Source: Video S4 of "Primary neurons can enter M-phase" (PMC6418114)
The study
The authors grow hippocampal neurons from embryonic day 17 CD-1 mice for 15 days, then transfect them with t1EK2, a truncated Cyclin E fused to Cdk2, meant to drive cell-cycle re-entry. They combine it with drugs or genes that disable cell-cycle checkpoints and test how the neurons respond.

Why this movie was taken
It is one of several time-lapse recordings following single live neurons. The neuron expresses t1EK2, RFP (red, cell shape), H2B-EGFP (green, histone label showing chromatin) and p53DN, a dominant-negative p53 that blocks p53 function. Monastrol (100 µM, Eg5 inhibitor) was added on the day of transfection for synchronization; one day later it was washed out and caffeine (3 mM) added to inhibit G2 checkpoint signalling. Main view: merged red and green, 20x objective. Insert, upper left: enlarged H2B-EGFP signal. Frames are 45 min apart, played at 1 per second; the printed clock runs from 0 to 720 min. No scale bar is visible in the frames supplied.

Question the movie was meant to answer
What happens to the chromatin and overall shape of this neuron over time after the treatment?

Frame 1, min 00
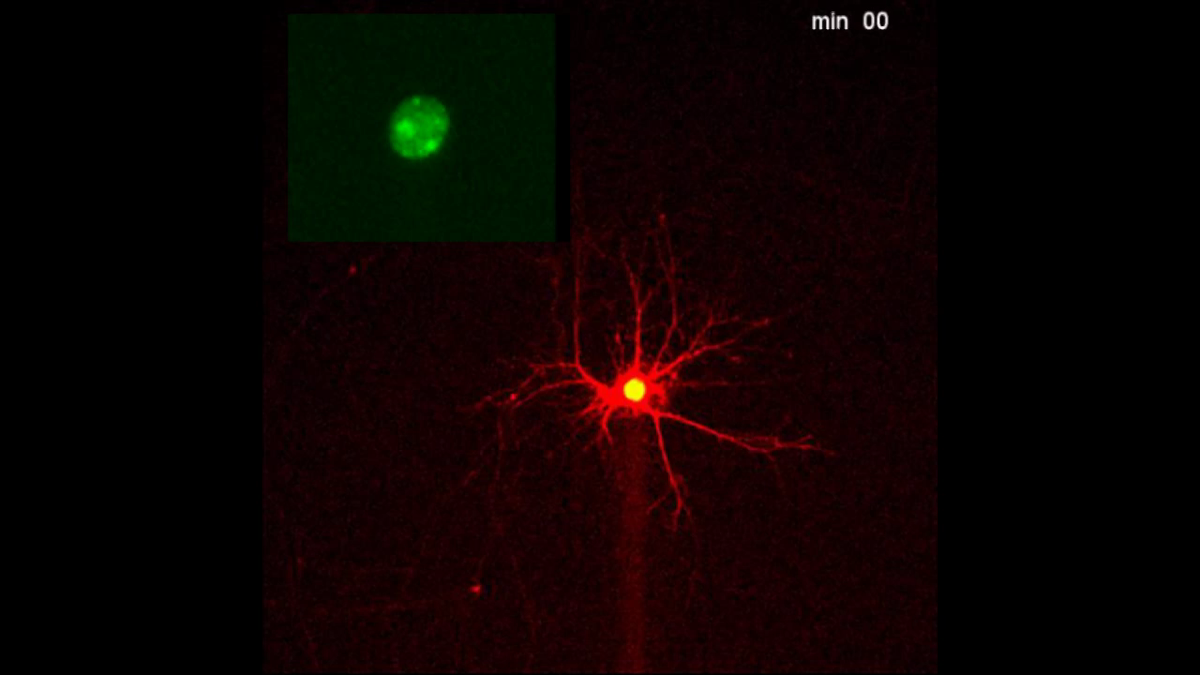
This hippocampal neuron is still an intact, interphase cell at the start of recording, whatever its cell-cycle machinery is being pushed to do. RFP fills a broad soma and many branching processes, mostly dendrites to judge by their taper, with thinner, fainter neurites beyond. H2B-EGFP marks a single round, smooth-edged nucleus with a few bright foci in otherwise diffuse chromatin. Those foci are probably chromocenters, the clustered pericentromeric heterochromatin typical of mouse nuclei, and nothing here looks like condensed mitotic chromosomes.

Neurons normally leave the cell cycle for good and devote their microtubules to supporting neurites rather than a spindle. The Cyclin E–Cdk2 fusion should force the G1/S transition and DNA replication. In other cells, replication stress or DNA damage then activates ATR/ATM and Chk1, which keep Cdk1 inhibited, while p53 sustains the arrest through p21. Here p53DN disables the p53 arm and caffeine weakens ATM/ATR signalling, so the test is whether the neuron can now enter mitosis, and whether it divides, stalls or dies. Monastrol, which blocks bipolar spindle assembly, has been washed out, so Eg5 should be available again. H2B-EGFP alone cannot show whether this nucleus has replicated its DNA and sits in G2.

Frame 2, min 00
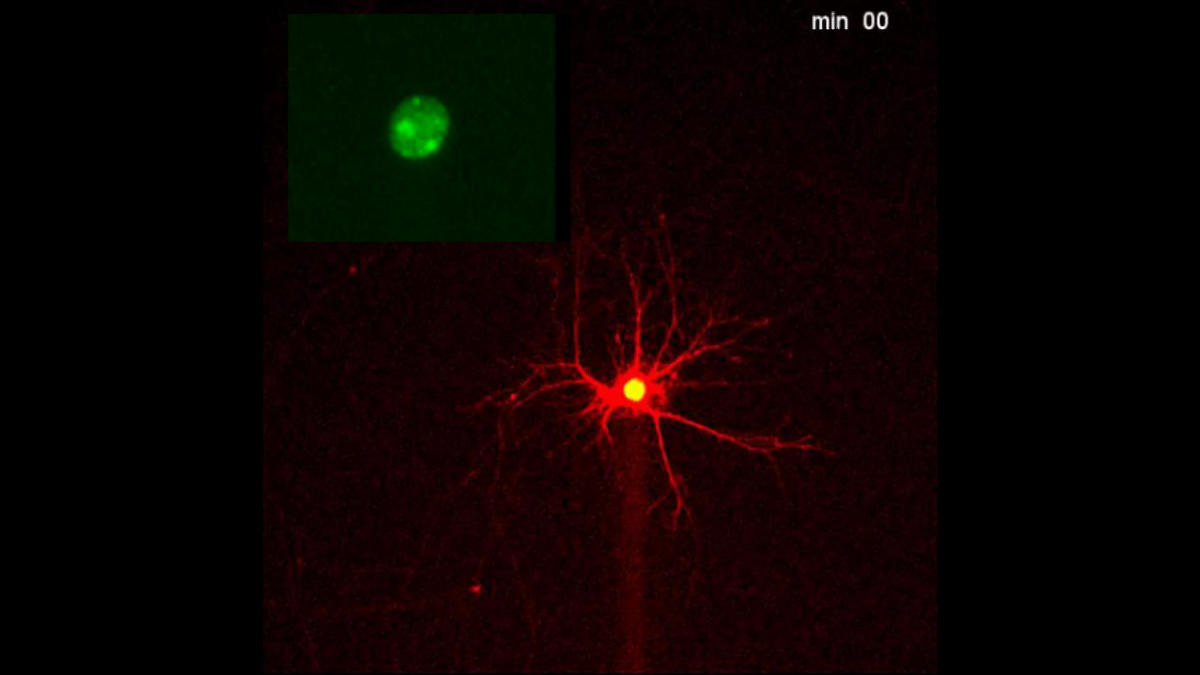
The neuron has not visibly changed, and the clock still reads min 00, so this is the same recorded moment held on screen and no biological time has passed. The nucleus keeps its round, smooth outline and the same pattern of H2B-EGFP foci, and the RFP-filled soma and dendrites are identical. This stillness therefore says nothing about whether the checkpoints are holding or whether the chromatin is stable under caffeine and p53DN; it only fixes the interphase baseline against which later condensation, nuclear envelope loss or neurite retraction can be judged.

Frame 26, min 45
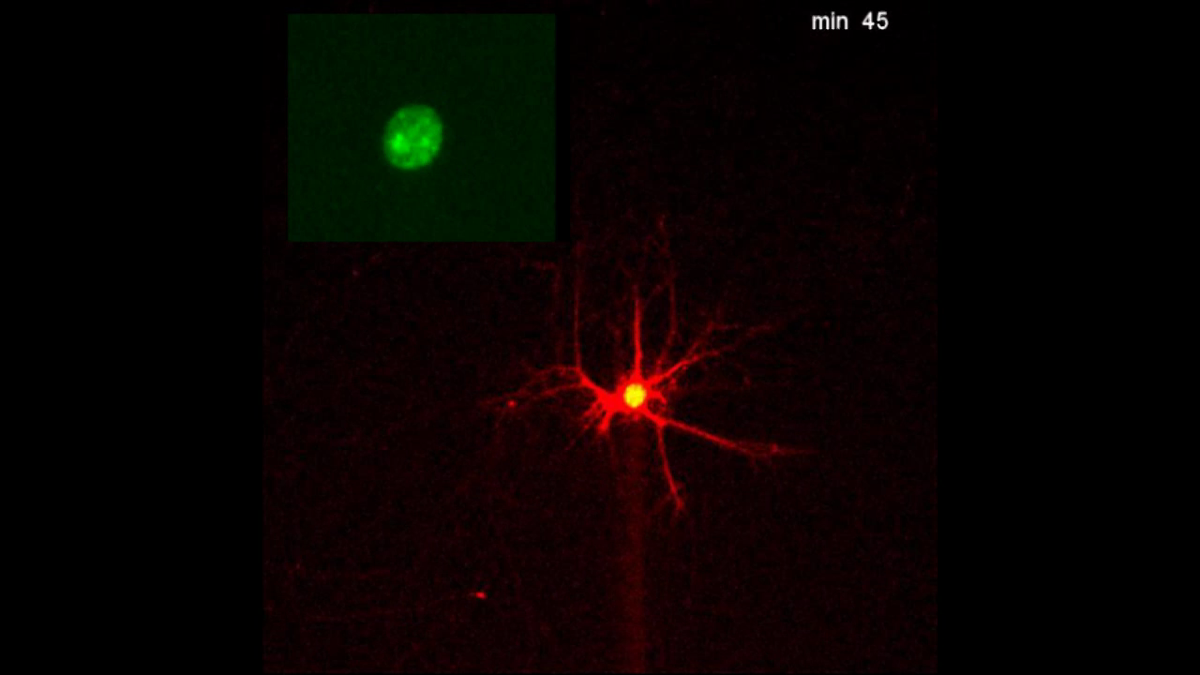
The neuron remains in interphase 45 minutes on: H2B-EGFP still fills one round nucleus of about the same size, with a smooth border and no separate condensed chromosomes. The chromatin looks slightly more mottled and some of the peripheral foci are less distinct. Early chromatin reorganisation could do this, but so could nuclear rotation or a small focal shift, so I would not call it prophase. If G2 checkpoint signalling is being relieved, Cdk1 has not yet produced visible mitotic condensation.

The main dendrites still radiate from the soma, but their finer distal branches have faded, and the dendrite opposite the two lower ones now shows a thicker, brighter shaft with its terminal fork barely detectable. Cytoplasm may be withdrawing toward the proximal dendrites, which would be expected if microtubule or actin support is weakening. Because many thin processes dimmed together, defocus is an equally good explanation; real retraction should persist or progress.

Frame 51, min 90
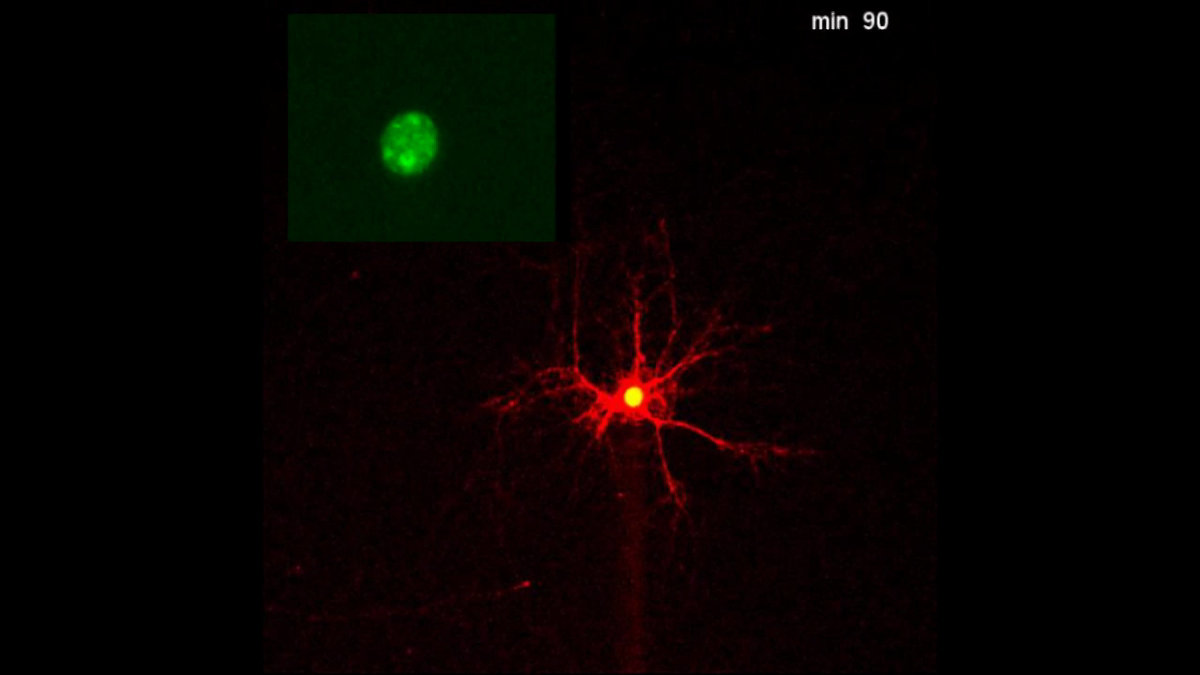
The neuron is still in interphase at 90 minutes and keeps its arbor, so relieving the checkpoints has produced neither mitotic entry nor visible collapse. The nucleus is turning inside a soma that does not turn: H2B-EGFP keeps the same size and smooth edge while its brightest focus, probably a chromocenter cluster, travels round the periphery by about 60°, in the same sense as a turn of about 30° in the first 45 minutes. In other cells such rotation comes from microtubule motors and actin pulling on the nuclear envelope, so this neuron's cytoskeleton is probably still working, and the movement requires no condensation.

Many fine dendritic branches are visible again, and the dendrite that looked shortened shows its distal part, so the possible withdrawal I raised at 45 minutes was largely defocus. Its outline is now knobbly, though, which could be spines or filopodia or the first small varicosities.

Far from the soma, a thin RFP-filled process has advanced its bright tip by roughly two nuclear diameters. This is probably an axonal growth cone extending through actin and microtubule assembly, though its parent cell cannot be traced here.

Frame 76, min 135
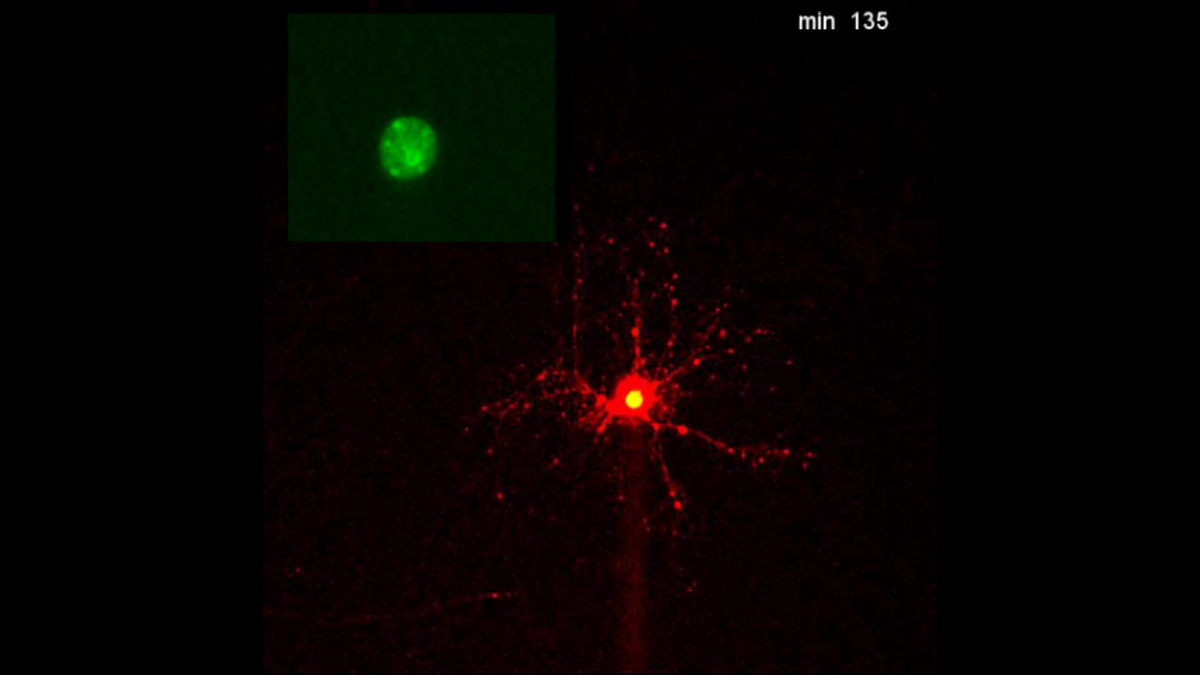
The neuron's dendritic arbor has broken up into beads within 45 minutes, while its chromatin remains interphase-like. The RFP-filled shafts that were continuous at 90 minutes are now rows of sharp swellings joined by thin or undetectable segments, and the finest branches are scattered dots. The soma has lost its fine fringe and looks more compact. Sharp beads on nearly every branch, still along their former paths, argue against defocus and simple retraction.

Beading like this in other neurons follows microtubule breakdown, calcium overload or osmotic swelling, and can be reversible if the membrane stays continuous, which RFP cannot settle here. The trigger could be failed cell-cycle re-entry, but 3 mM caffeine can also release calcium from the ER, so direct toxicity is possible.

In the same interval the distant process pulls its bright bulb back by about one and a half nuclear diameters, leaving a thin thread ahead of it. It either belongs to this neuron or meets the same stress in the bath.

H2B-EGFP still fills a round, smooth-edged nucleus of similar size, turned a little further in the same sense, so neither mitotic condensation nor pyknosis is evident. Visible damage to the dendrites therefore precedes any overt nuclear collapse.

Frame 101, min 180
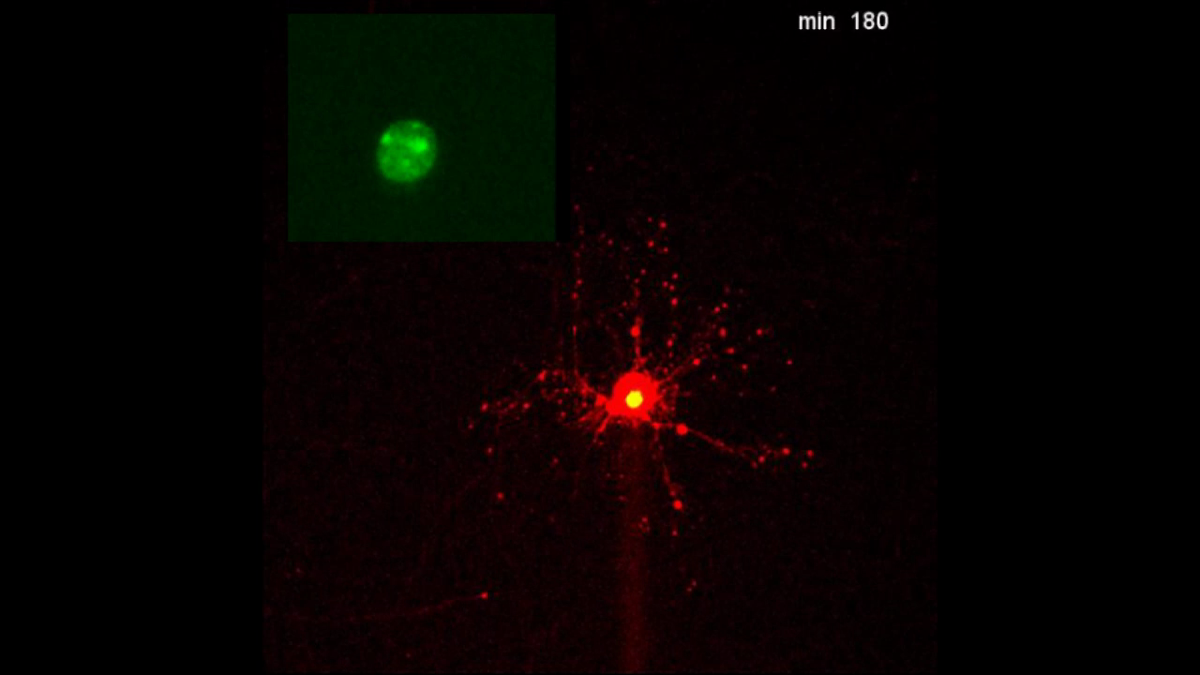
The neuron's dendrites are moving from beading toward fragmentation in place. The larger RFP-filled swellings keep their positions but are rounder and more isolated, while many connecting segments and smaller beads have faded. Cytoplasm is probably draining into the remaining varicosities as the microtubules between them fail, perhaps with calcium-activated calpain cutting the cytoskeleton, though nothing here reports calcium or protease activity. With no recovery in 45 minutes, reversible swelling looks less likely, but RFP cannot show whether the thinnest bridges have severed.

The soma is rounding into a smoother dome, as expected if actomyosin tension is no longer opposed by dendritic support and adhesion. It still holds RFP, so its membrane has not grossly ruptured. The distant process draws back by about another half nuclear diameter.

Two bright H2B-EGFP clusters now lie in one half of the nucleus. The whole pattern matches the earlier one if the nucleus has turned by roughly 100°, again in the same sense, so rotation explains it better than chromocenter regrouping. The forces that turn the nucleus therefore seem to have outlasted the dendritic shafts; the unchanged size and smooth outline show neither mitotic chromosomes nor pyknosis.

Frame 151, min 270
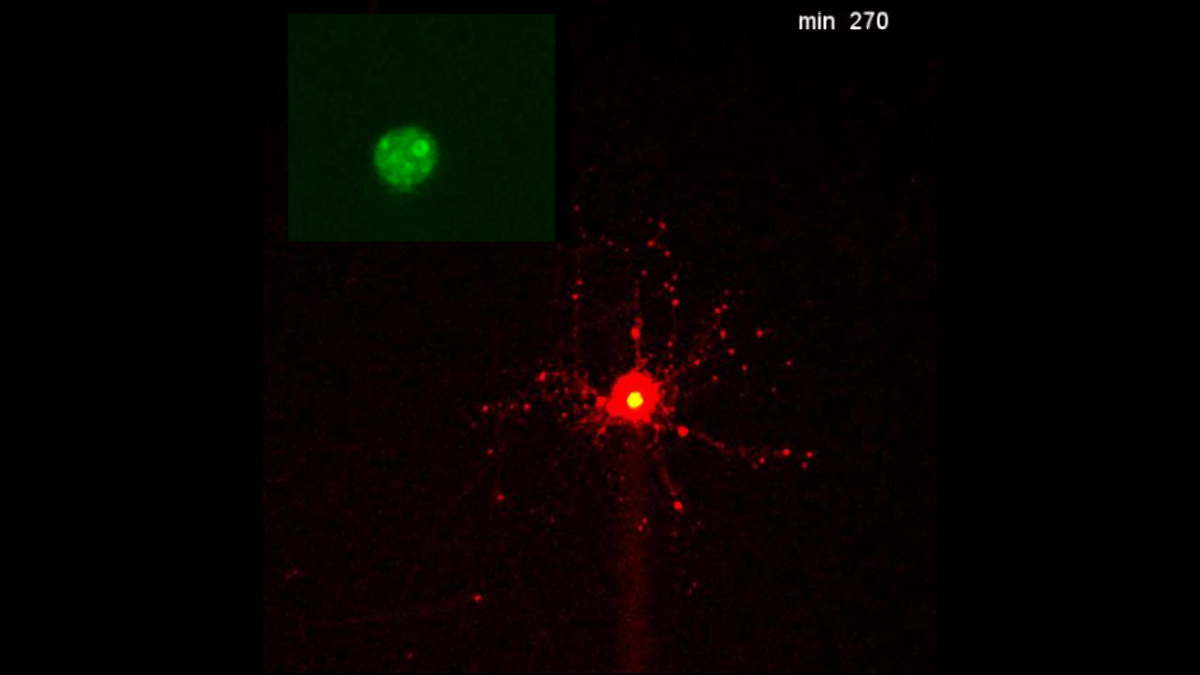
The neuron has passed from abrupt dendritic breakdown into slow attrition. Over 90 minutes the large RFP-filled swellings hold their positions, probably still anchored to the substrate, while many smaller beads and fine links fade. Loss of cytoplasm, local membrane rupture or bleaching could each dim them. Faint shafts persist in some proximal dendrites, so fragmentation is incomplete. The distant process retracts by about another third of a nuclear diameter.

The soma still holds RFP, and its main body becomes slightly rounder as the dendrite stumps thin, although short ragged projections remain around its base. The cell body is outlasting its arbor, perhaps because its larger volume and mitochondrial supply buffer calcium and ATP stress better.

Within the round, similar-sized nucleus, a bright H2B-EGFP cluster now resolves into a ring around a darker centre. This is probably heterochromatin around a nucleolus. A nucleolus would normally disassemble during prophase, so this favours persistent interphase over mitotic entry. The ring keeps its place in the nucleus from 225 to 270 minutes, apart from a swing of about 20°, so the sustained turning of the first three hours has stopped. Weaker cytoskeletal pulling could explain this, which would fit the loss of the dendrites, but no motor or filament is labelled.

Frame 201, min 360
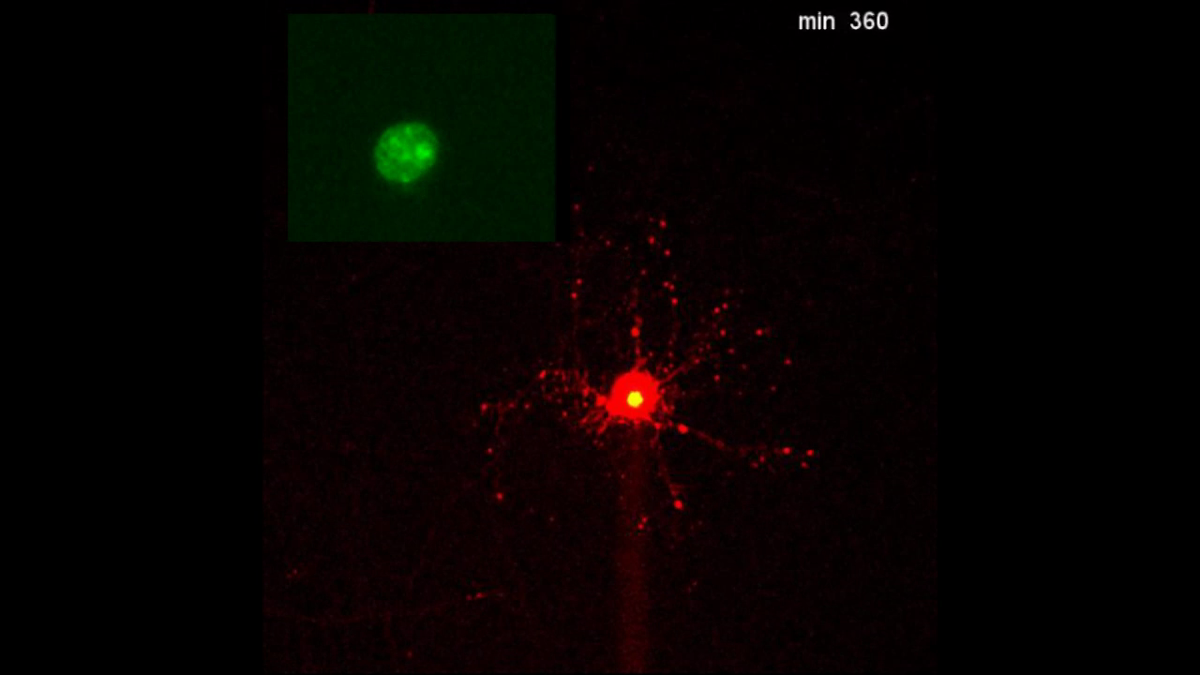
The neuron has settled into a stable, beaded state: its dendritic breakdown has largely stalled, and most large RFP-filled swellings keep their places over 90 minutes, though some dim a little. Thin links reappear between beads on the long branch beside the soma, and a proximal shaft on the opposite side is clearer. Some membrane bridges I suspected were lost have therefore probably survived, too thin or too far out of focus to see; regrowth is less likely because the beads have not moved.

The distant process keeps its bulb in the same place but dimmer, with a second bead just behind it and a faint thread about one nuclear diameter long ahead. A weak filopodium-like extension would look like this, but so would a thread left by the earlier withdrawal, so renewed growth is uncertain.

The soma retains RFP and its ragged edge. In the similar-sized, smooth-edged nucleus, the H2B-EGFP ring has become a solid bright focus at almost the same position. A small tilt or focus change that hides its darker centre would explain this, and the perinucleolar reading still stands as probable. The nucleus has not resumed its sustained turning, and neither mitotic condensation nor pyknosis has begun.

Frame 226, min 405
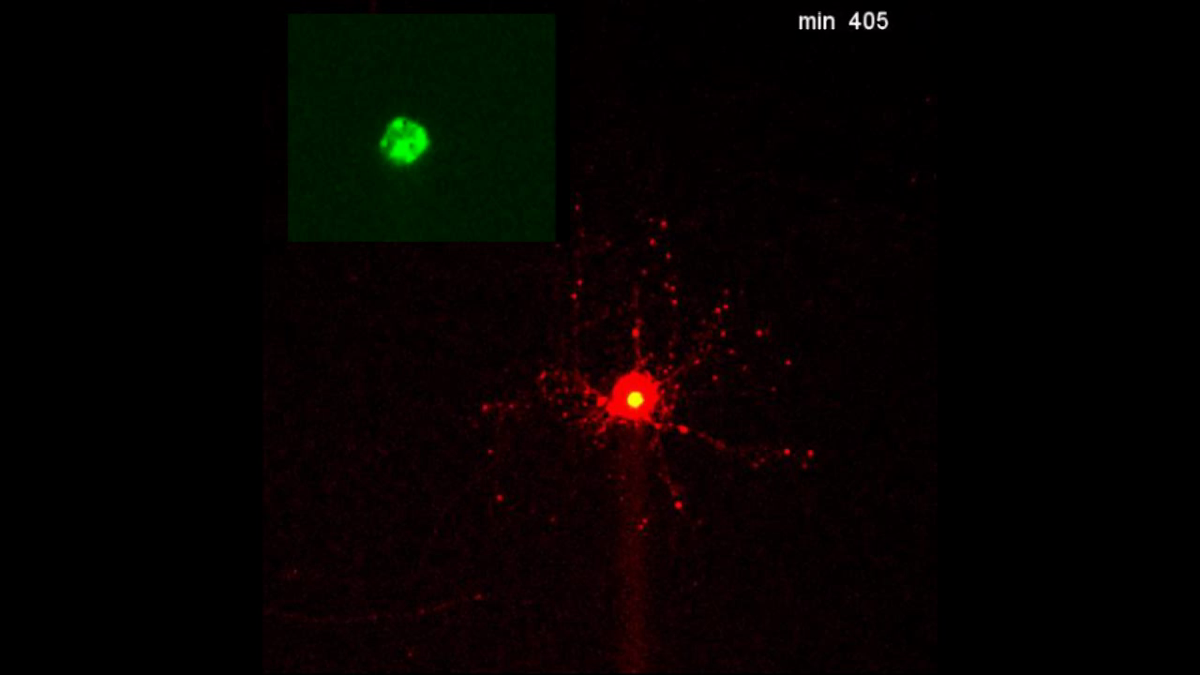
The neuron's chromatin has abruptly condensed, the first clear nuclear change in the recording. Within 45 minutes the H2B-EGFP nucleus has lost about a quarter of its diameter and become nearly half again as bright, as expected if much the same histone is packed into less volume. Its edge is now lumpy, with dense clumps separated by dark gaps, but the mass keeps one compact outline. Beads on the dendrites look about as sharp as before, so a focus shift is unlikely to explain this.

Two processes fit. Caffeine and p53DN may have let Cdk1 act, with condensins compacting chromosomes in a mitotic entry. Alternatively, this is early pyknosis, in which caspase- or calcium-dependent pathways collapse the chromatin. Companion recordings show why one time point cannot decide: a neuron entering M-phase under other drugs (Video S3) also compacts first, whereas one given this same treatment (Video S5) spreads its chromatin into a ragged mass without shrinking much. The dendritic breakdown hours earlier makes death the likelier reading. H2B cannot show whether the nuclear envelope is intact.

The dendritic beads mostly stay in place, some fainter. The distant process loses its forward thread and its tip dims, while a varicosity shows nearly three nuclear diameters behind the tip.

